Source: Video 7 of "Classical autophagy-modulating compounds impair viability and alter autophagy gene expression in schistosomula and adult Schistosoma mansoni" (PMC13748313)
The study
The authors expose larval (schistosomula) and adult S. mansoni, a parasitic blood fluke, in vitro to compounds that induce or inhibit autophagy in other organisms, and measure viability, appearance, movement and expression of autophagy genes.

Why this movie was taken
It belongs to a set recording the morphology and motility of schistosomula after 120 h with each compound, beside medium, DMSO and auranofin (killing control) movies. According to the supplement, these larvae were incubated with spautin-1 at 100 µM, used as an autophagy inhibitor; the main text's order of citation would instead make this file wortmannin, so the compound is not fully certain. Larvae were made from cercariae (BH strain), cultured for 3 days before treatment, and kept in a 96-well plate without drug renewal. Single panel, inverted light microscope, 10× magnification, no fluorescent marker. The paper does not say what the thin dark needles in the medium are. Frame interval and scale are not given.

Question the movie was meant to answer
What do the schistosomula look like, and how do they move, after 120 h with this compound?

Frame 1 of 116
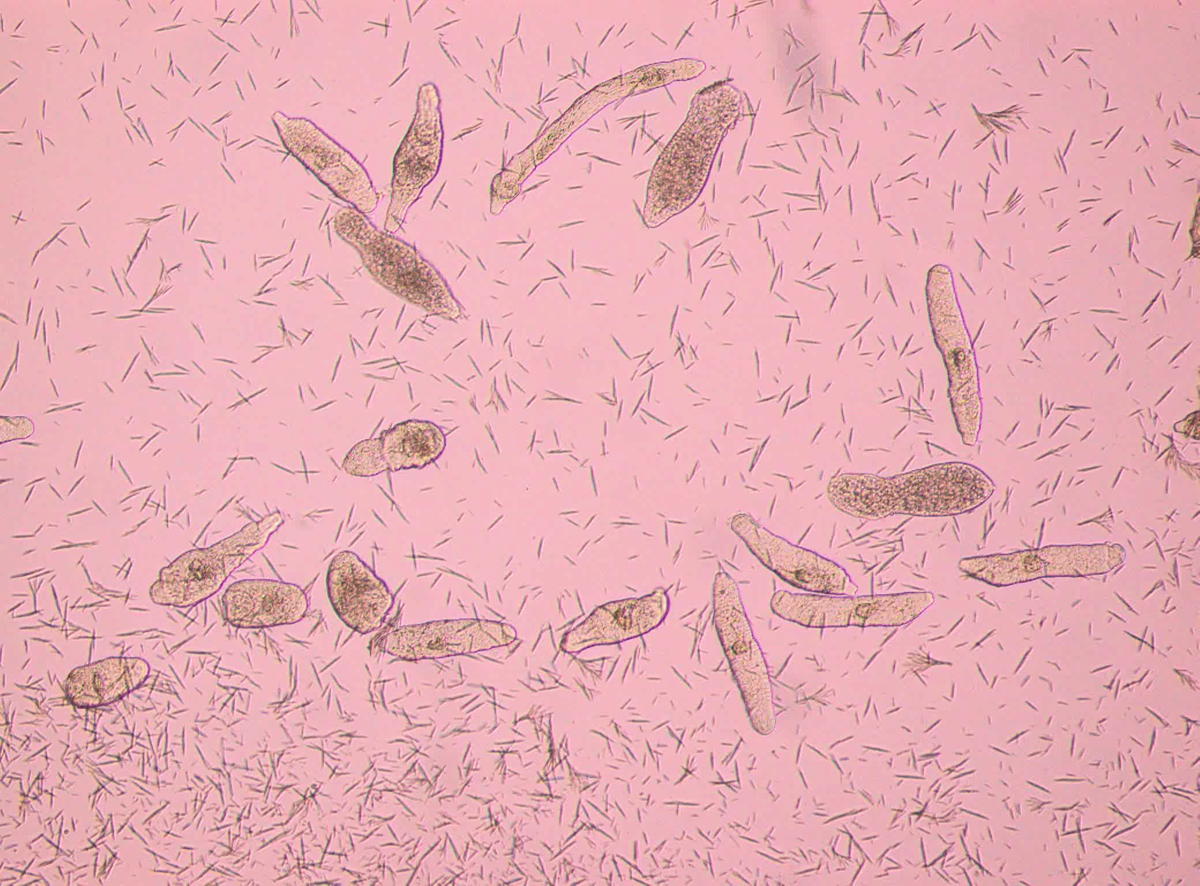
These are schistosomula, the larvae a blood fluke becomes after the cercaria sheds its tail and remodels its surface. Each body is wrapped in a tegument, a living syncytium that absorbs nutrients and shields the worm. Beneath it, circular muscle squeezes the body long and thin while longitudinal muscle shortens it, under neural control, so shape is a readout of muscle state. Autophagy normally recycles damaged organelles and cytoplasm through lysosomes. Spautin-1 suppresses it in mammalian cells by destabilising Beclin-1, and wortmannin by blocking PI3-kinases including VPS34; whichever was used, the test is whether larvae stay intact and motile after 120 h.

Most larvae still hold a smooth, continuous outline, with translucent tissue and a denser central patch, probably gut or acetabular region, so gross tegument integrity survives. Their shapes range from slender and extended to short and oval, and one is pinched at mid-body, consistent with muscles caught at different phases of contraction. A few are uniformly dark and granular, which may mean internal damage, though motion must decide whether they are alive. The needles are probably precipitated compound, in which case the dissolved dose would be below 100 µM, but their identity is unproven.

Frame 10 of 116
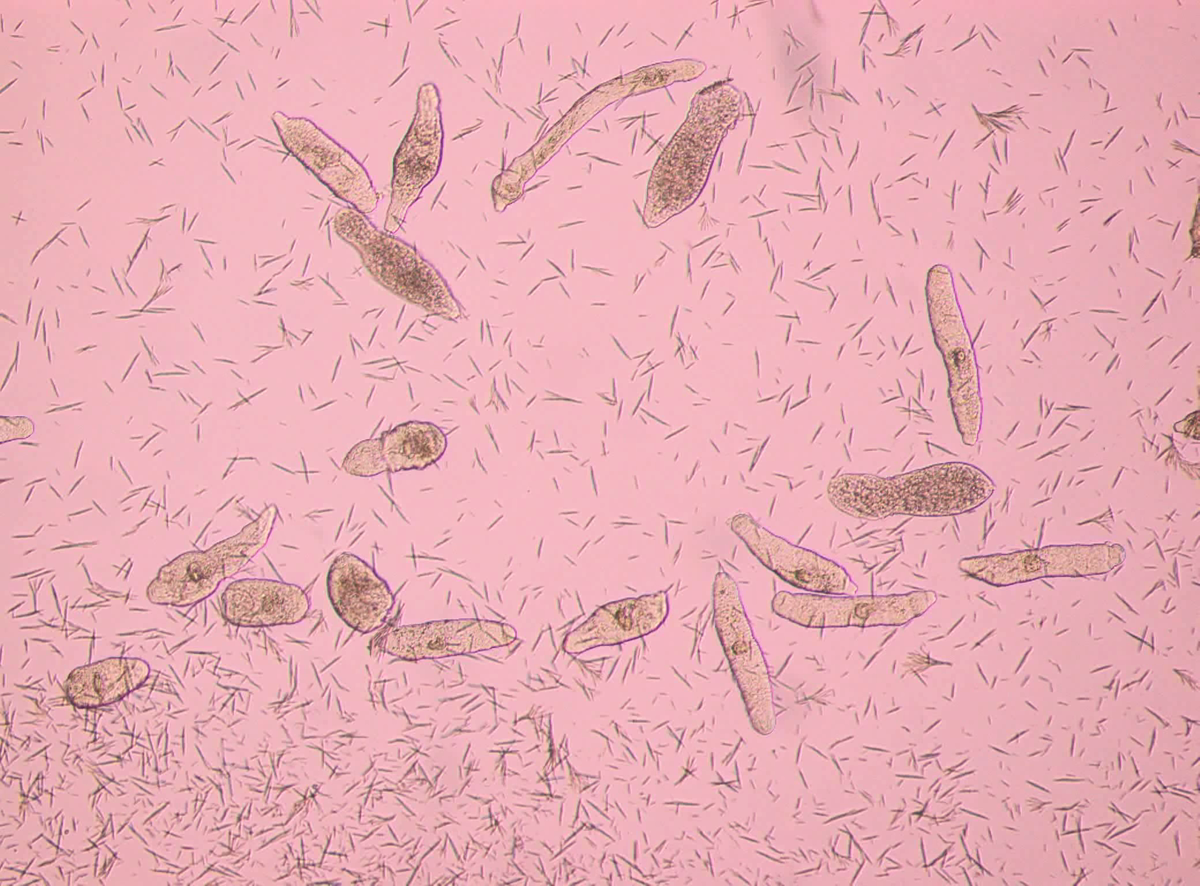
Several larvae are alive and still driving their body-wall muscle, but only gently. Near the lower edge of the group, one larva swings its tapered end sideways and straightens it while its broad end barely shifts. The dark oval larva nearby reshapes its ends a little, the hooked tip of a translucent larva further along becomes blunter, and the pinched larva begins to tilt its rounder half while keeping its constriction. The needles around them stay put, so neither medium flow nor stage drift explains these changes. Local bending probably reflects longitudinal fibres shortening more on one side, which implies that nerve, muscle and energy supply still work in these animals.

No larva travels, and most, including the slender ones, hold almost the same shape. The three large, granular larvae show no movement, which fits damage or death, but several translucent ones are just as still, and the interval is too short to exclude slow contractions. The unchanging waist suggests sustained circular-muscle tone or a fixed deformity rather than a travelling wave, so my earlier reading of it as a passing contraction phase is less secure.

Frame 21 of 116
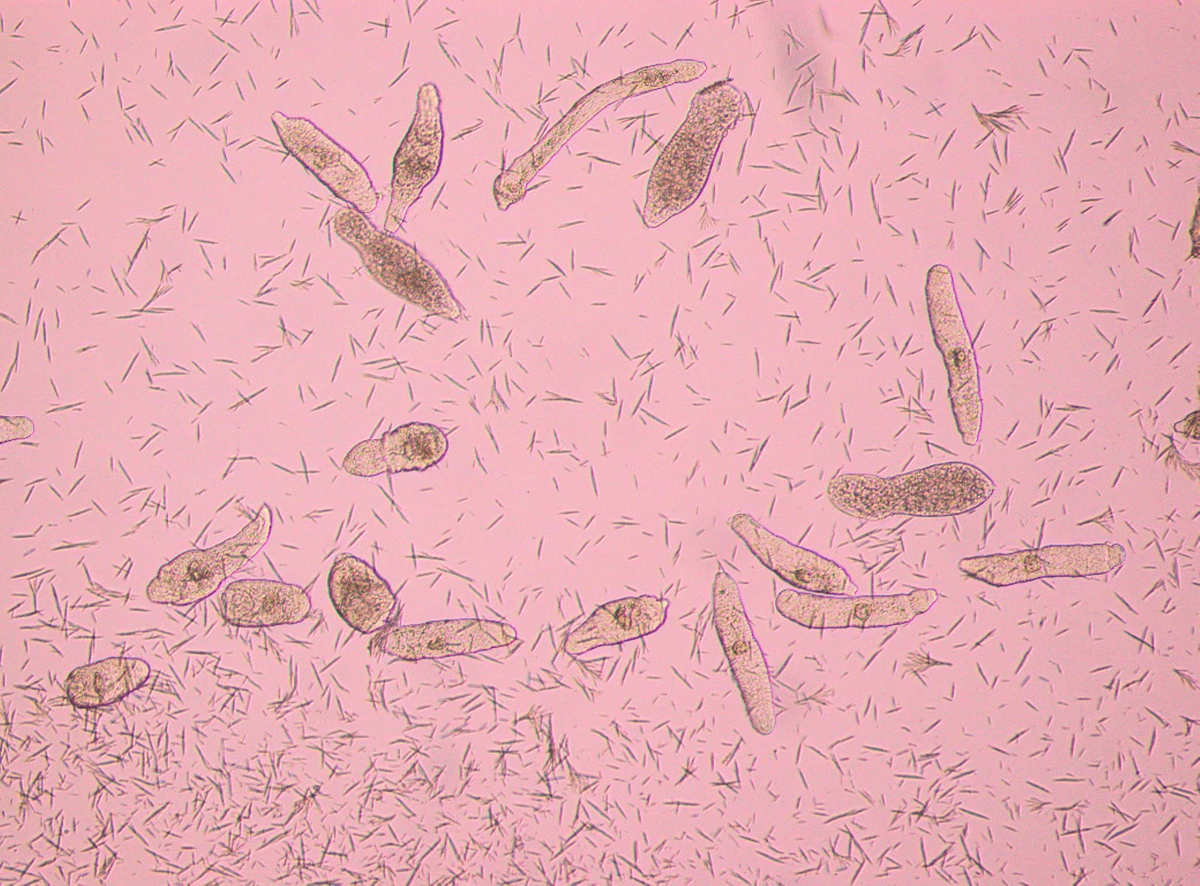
The responsive larvae keep making small, local contractions, mainly at one end of the body, and a dark animal is among them. The dark, oval larva draws in its upper end within a few frames, leaving a thin, pale cap beyond the darker tissue; longitudinal fibres there probably pulled the contents back from the surface layer. The tapered larva bends its narrow tip into a hook while its broad half stays put, and its oval neighbour lengthens very slightly. Further right, a translucent larva shifts its blunt upper tip sideways. The pinched larva swings its rounder half downward about its waist, which shows living muscle in it or a push I cannot see.

In the lower of the two touching larvae, a narrowing forms just behind one tip, leaving a small knob, and the opposite end draws in a little. Circular fibres tightening behind the tip would produce that shape. The nearly horizontal larva beside it has a similar end cap, but that was present from the start and does not change, so it may be ordinary anatomy rather than a contraction.

None of these contractions becomes a whole-body cycle of stretching and shortening, and no larva moves away. The three large, granular larvae again keep their outlines, which fits paralysis or death without proving it.

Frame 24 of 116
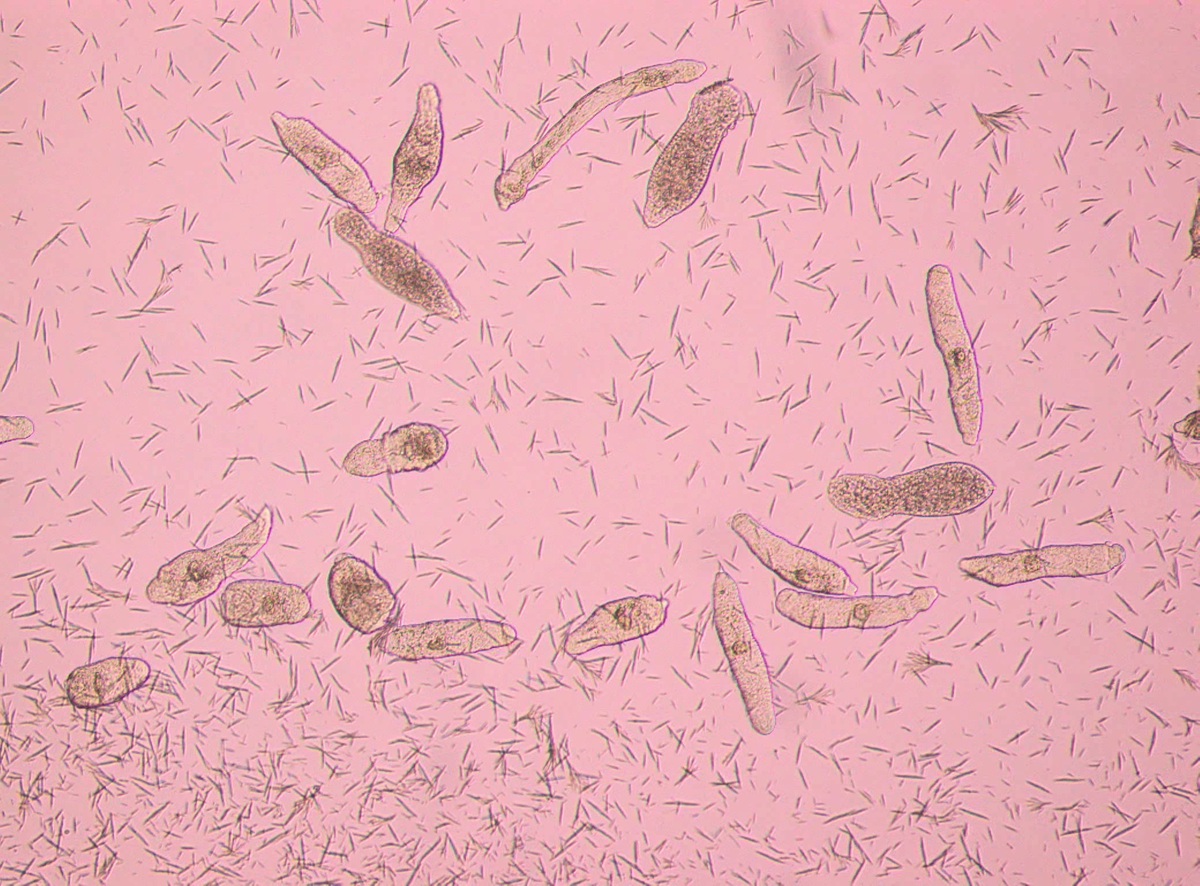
The larvae barely change over this very short interval, so the muscle activity seen so far is slow or intermittent rather than a continuous rapid beat. In the lower of the two touching larvae at right, the end knob lifts slightly and the narrowing behind it deepens a little, while the rest of the body holds still. Circular fibres there are probably still tightening. The nearby, nearly horizontal larva keeps its end cap exactly as it was in the first frame, so that boundary is not evidence of muscle work.

The tapered larva at lower left shifts its tip only marginally, too little to call a new bend. The dark oval larva keeps its upper end drawn in behind the pale cap. The large, granular larvae remain unchanged, but so do most translucent ones, so stillness over this interval adds almost nothing to the case for their death.

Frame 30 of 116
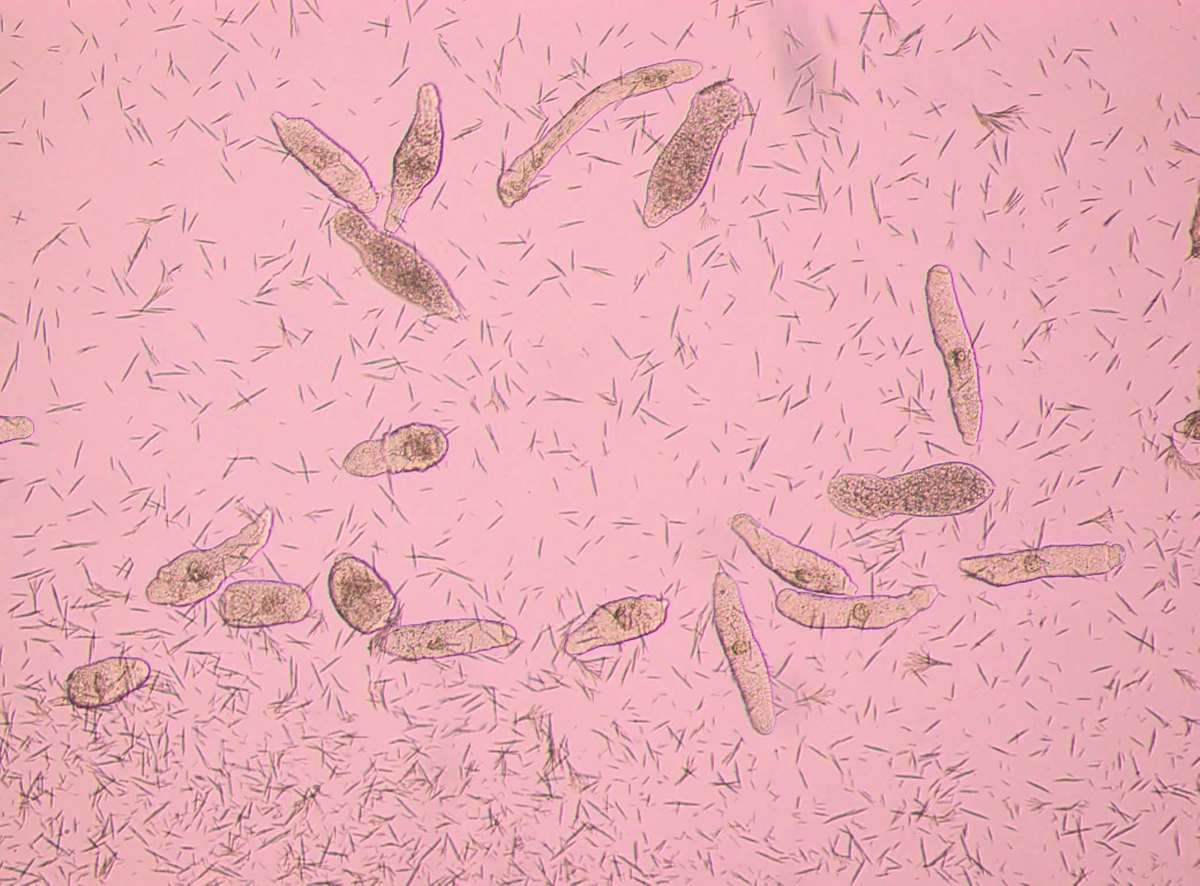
The long, slender larva at the top now shows a small muscle response: its two tips draw slightly toward each other while the gentle curve of its body persists. Longitudinal fibres probably shorten it a little against partly relaxed circular muscle. Neighbouring needles and larvae keep their positions, so drift does not account for this. Having held its length until now, it proves able to contract, only slowly and weakly.

The tapered larva at lower left pulls its narrow tip back marginally, and the pinched larva slightly smooths the outline of its rounder half without releasing its waist. That persistence favours lasting tone or a fixed deformity over a passing wave. The large, granular larvae again show no clear change, and no larva completes a stretch-and-shorten cycle or crawls. Slow, local contraction without locomotion remains the pattern.

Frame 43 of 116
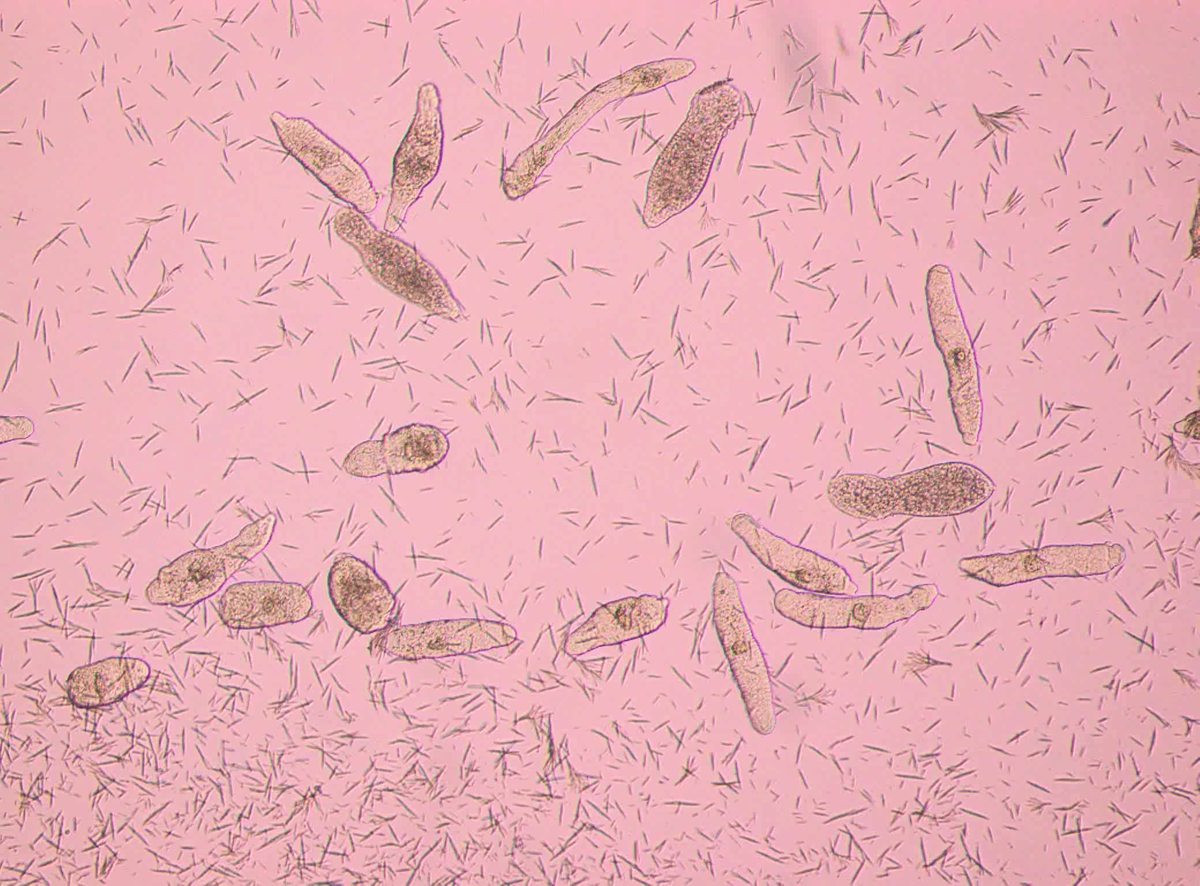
The slender larva at the top keeps shortening, by about 5% over this interval, so its earlier small response was the start of a slow, sustained contraction rather than a twitch. Its lower tip draws further up toward the body and becomes blunter, and its upper tip pulls in slightly, while nearby needles stay put. The gradual progress in one direction, with the curve retained, fits longitudinal fibres along much of its length tightening together, probably at low drive. This qualifies my view that contractions stay at one end, although no re-extension follows yet, so it is only half a crawling cycle.

The tapered larva at lower left tilts its narrow tip a little toward its oval neighbour. The lower of the two touching larvae keeps the collar behind its end knob, which suggests circular muscle holding local tension; the nearly horizontal larva's end cap is simply unchanged. The pinched larva's waist does not release, which still fits tone or deformity, and the large, granular larvae do not move, which still fits paralysis or death without proving it.

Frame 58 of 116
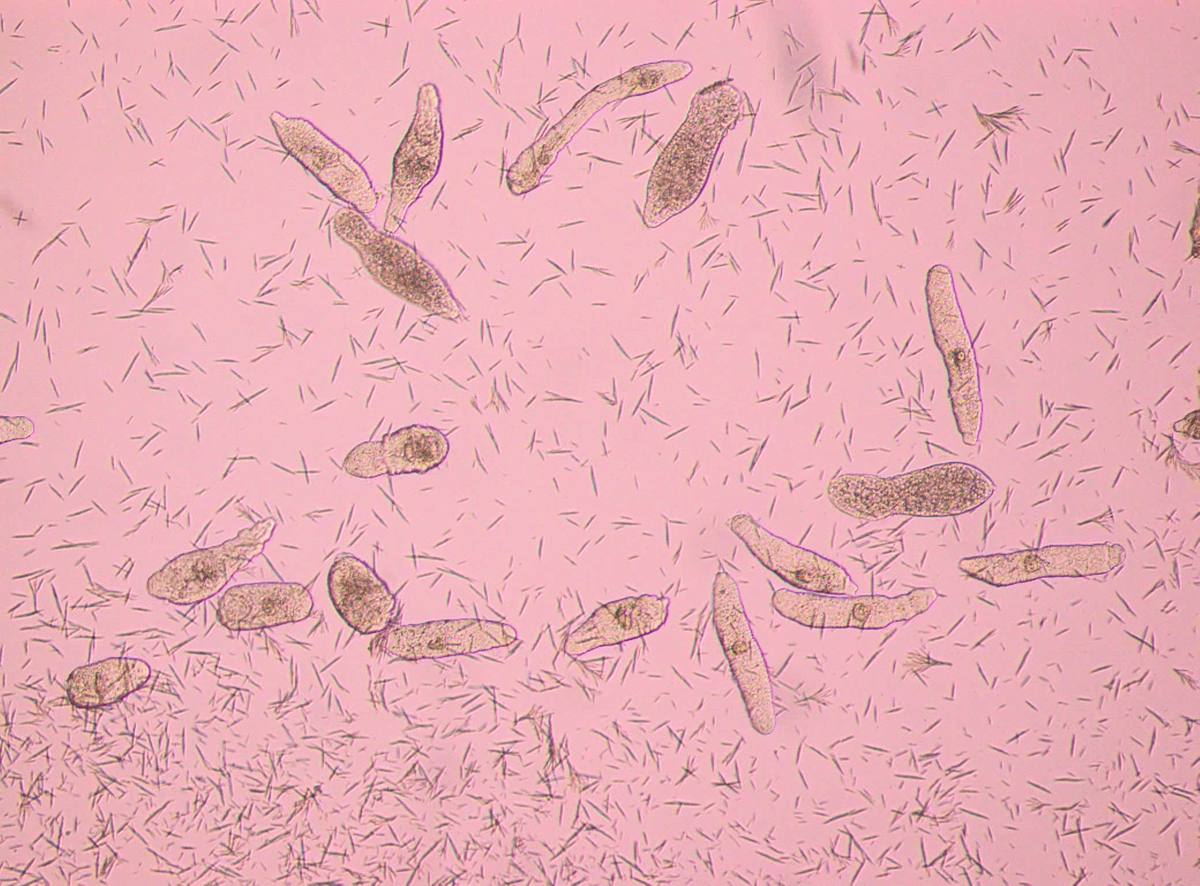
The slender larva at the top is still shortening slowly: its lower end draws in a little more and rounds off its pointed corner, and its upper tip retracts slightly, while nearby needles hold position. Longitudinal muscle is therefore probably still contracting, and circular muscle has not yet visibly stretched the body out again.

The tapered larva at lower left smooths the shoulder of its broad end, and the outline of its narrow half becomes scalloped. The tegument is probably folding as the fibres beneath it shorten, since a surface that cannot shrink as fast must wrinkle; local blebbing is an alternative, but the ripples appear along with the movement. This larva is thus not limited to moving its tip.

In the lower of the two touching larvae at right, the notch close to the tip fades while a new narrowing forms further back, so the end segment grows longer and less knob-like. Circular tension has probably shifted away from the tip rather than simply let go. The pinched larva keeps its waist, the large, granular larvae stay still, and no larva crawls.

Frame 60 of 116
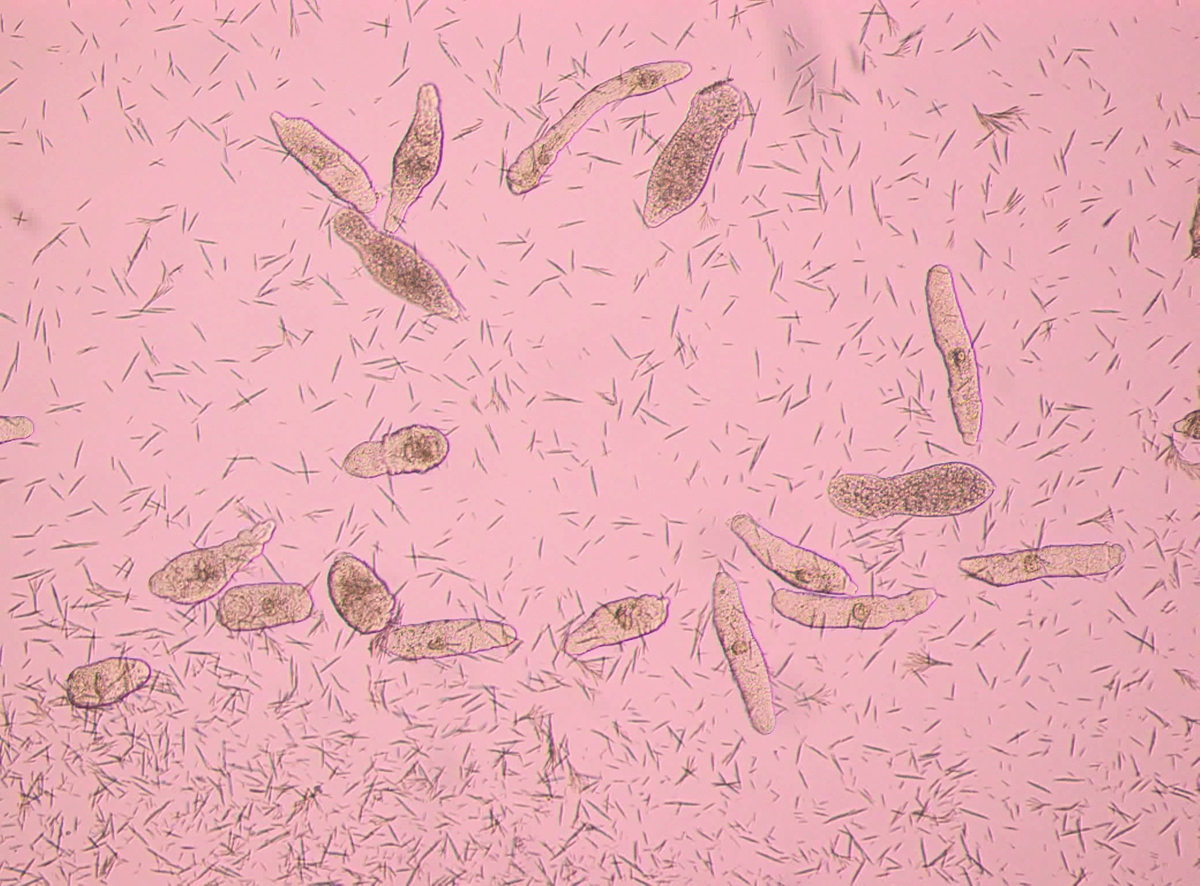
The responsive larvae hold almost the same contraction state over this very short interval, as expected of slow muscle activity rather than rapid beating. The tapered larva at lower left may draw its broad end in very slightly further while its narrow tip stays in place, continuing the shortening seen before, but the shift is close to the limit of what can be resolved. Its narrow half stays scalloped, so the ripples do not vanish at once. That fits tegument held in folds over muscle that remains shortened, though it does not exclude blebs, which would also persist; smoothing as the larva re-extends would favour folds.

The slender larva at the top neither re-extends nor clearly shortens further, so its longitudinal muscle probably keeps its tension. The pinched larva retains its waist, and the dark, granular larvae remain still, but so do most translucent ones, so this interval adds little evidence about their viability.

